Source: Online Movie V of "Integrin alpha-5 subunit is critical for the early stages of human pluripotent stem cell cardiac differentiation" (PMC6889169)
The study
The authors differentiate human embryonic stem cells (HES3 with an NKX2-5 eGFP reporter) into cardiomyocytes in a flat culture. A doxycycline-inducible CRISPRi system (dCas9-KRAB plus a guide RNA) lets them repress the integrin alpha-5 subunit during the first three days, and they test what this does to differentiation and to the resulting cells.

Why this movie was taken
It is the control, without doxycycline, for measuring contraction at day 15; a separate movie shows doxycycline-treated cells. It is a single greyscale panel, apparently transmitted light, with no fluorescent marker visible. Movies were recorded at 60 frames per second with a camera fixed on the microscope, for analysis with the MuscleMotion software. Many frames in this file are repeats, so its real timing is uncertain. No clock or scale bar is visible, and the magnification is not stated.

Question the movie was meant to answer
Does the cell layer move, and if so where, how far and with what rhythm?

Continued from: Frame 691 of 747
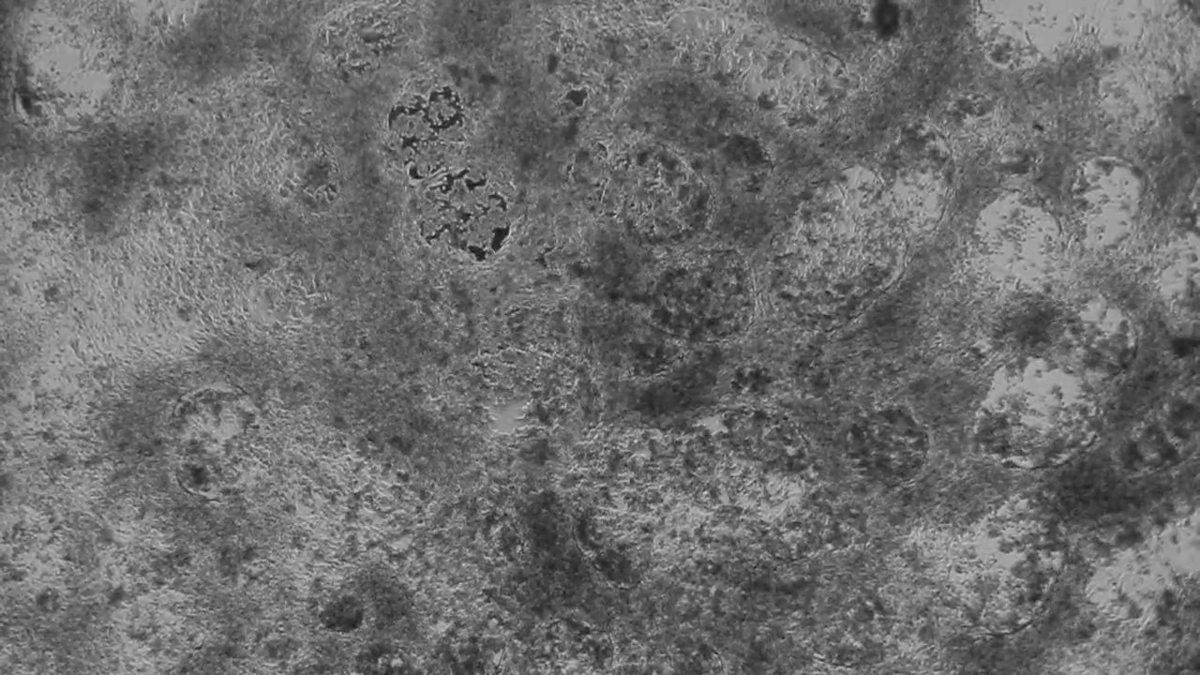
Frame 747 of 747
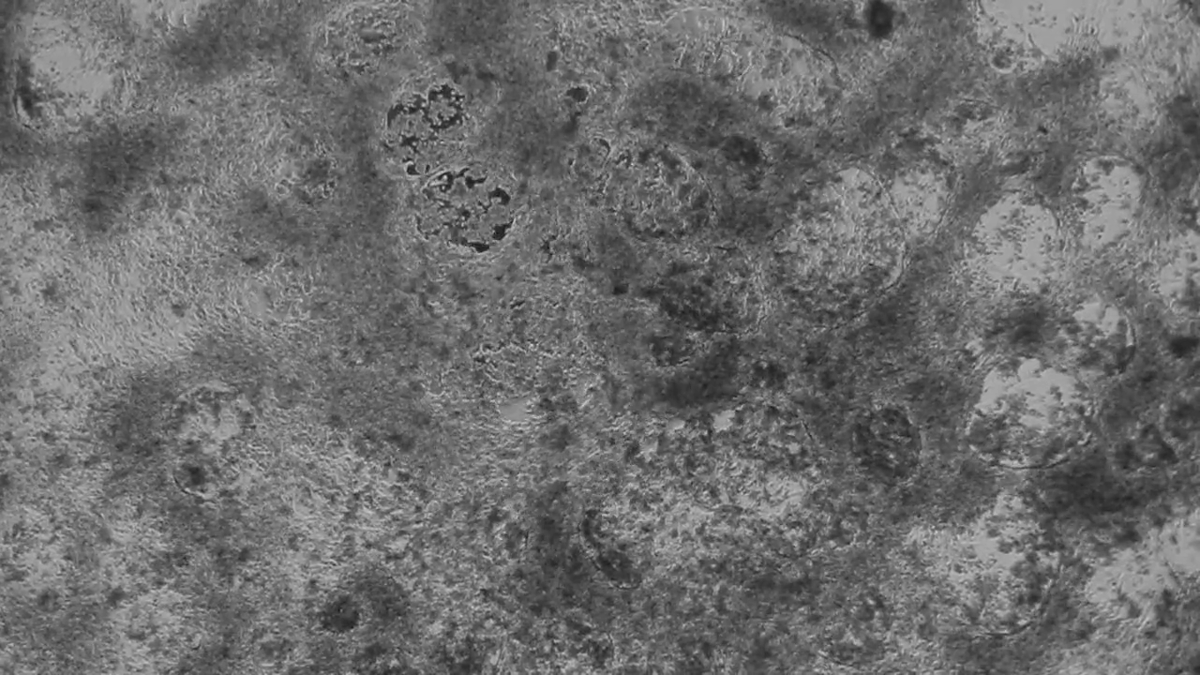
The sheet is caught partway through another contraction, not at rest, so cells are probably still shortening as the movie ends. After releasing the previous beat, the tissue pulled in again and now nearly matches its layout 40 frames earlier, so the spacing and path of the beat are unchanged, although the true rate stays unknown.

Dome-side tissue has again led. The dark cluster is nearly halfway to its peak while the dark cells below the pale gap have made only a tenth of theirs; those cells then swing quickly toward the tract as the cluster and fleck begin to turn back. The tissue between the dark cells and the tract therefore lengthens by about 4% before it shortens. In dyssynchronous hearts, early-activated muscle likewise stretches muscle activated later, so delayed excitation on the gap side is probable, though slack taken up in passive tissue could do the same.

Overall, this control culture beats regularly and reversibly, with the largest movement around the central tract and smaller movement across most of the sheet. Alpha-5's contribution needs the doxycycline comparison.

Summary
This day-15 control culture is an uneven sheet of human stem-cell derivatives that beats without visible stimulation, presumably because coupled cardiomyocytes depolarise spontaneously and calcium drives sarcomere shortening. From frame 123 to 747 it completes 15 contractions, 40.4 file frames apart, and a sixteenth is under way at the end.

Each beat has an order. A band on the side of the dense central tract facing the large pale domes shortens first, drawing the tract toward the domes (frames 129-139). The pale gap and the dark cells beneath it then move toward the tract, peaking near frame 149 as the gap narrows, while tissue on the gap's far side is stretched by about 15%. The lower dark-speckled structure holds its inward position longest. Dome-side tissue relaxes and recoils past rest, by about half of its forward travel, while gap-side tissue is still pulled in; the whole sheet is back at rest by frame 169. Calcium removal and elastic recoil of stretched matrix and neighbours probably restore it. Layouts at frames 249, 371, 491, 569 and 691 closely match, the last two being caught just before full relaxation, so the deformation is reversible. The force-producing cells remain unidentified.

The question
The movie answers this largely. The layer moves most around the central tract, the pale gap and the speckled structures, but at the peak about two-thirds of the view is displaced. The far side of the sheet swings outward, away from the centre, so another contracting region probably lies at or beyond that edge. Most pale domes stay almost still. Opposed movements argue against stage drift. The largest tracked displacement, in the dark cells below the gap, is about their own width, but without a scale it cannot be given in micrometres. The rhythm is regular, with beat intervals varying by about 1% or less where tracking is sharpest. The movie opens with a still title card; the beating frames examined do not repeat. If each is one of the 60 recorded per second, a cycle lasts about 0.67 seconds, roughly 90 beats per minute, but the file's playback timing could not be confirmed. Alpha-5's effect cannot be judged from this control alone.

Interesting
1. Gap-side tissue moves later, and dome-side tissue overshoots while it is held inward. By then the dome-side band is no longer shortened, so late-activated cardiomyocytes probably pull those already relaxing, like the rebound stretch of early-activated wall in dyssynchronous hearts (PMC10716988). I am confident of the order, moderately of this cause; uneven stiffness could mimic it, and in human iPSC-derived cardiomyocyte sheets contraction order did not simply follow excitation (PMC7511828). Voltage and calcium imaging with traction-force microscopy, pacing from either side, would separate them.

2. Dome-side tissue never rests between beats: its return from the overshoot runs straight into the next pull, whereas the dark cells below the gap pause for a few frames. At this rate the late side may only just let go before the early side contracts again. Slow viscoelastic recovery could add to it. I am confident of the movement, less of the cause. Slower pacing, myosin inhibition and simultaneous calcium imaging would test it.

3. Rounded pale structures persist beside beating tissue. Most barely move, but one has its tract-facing margin drawn in at each beat checked while its interior shifts little. They could be fluid-filled domes over non-muscle cells, stiff boundaries, or areas less firmly coupled to the contracting cells. Their persistence is clear, but their identity is a guess. Confocal sections, NKX2-5 reporter imaging, and troponin and epithelial staining would identify them; puncturing one could test its mechanical role.

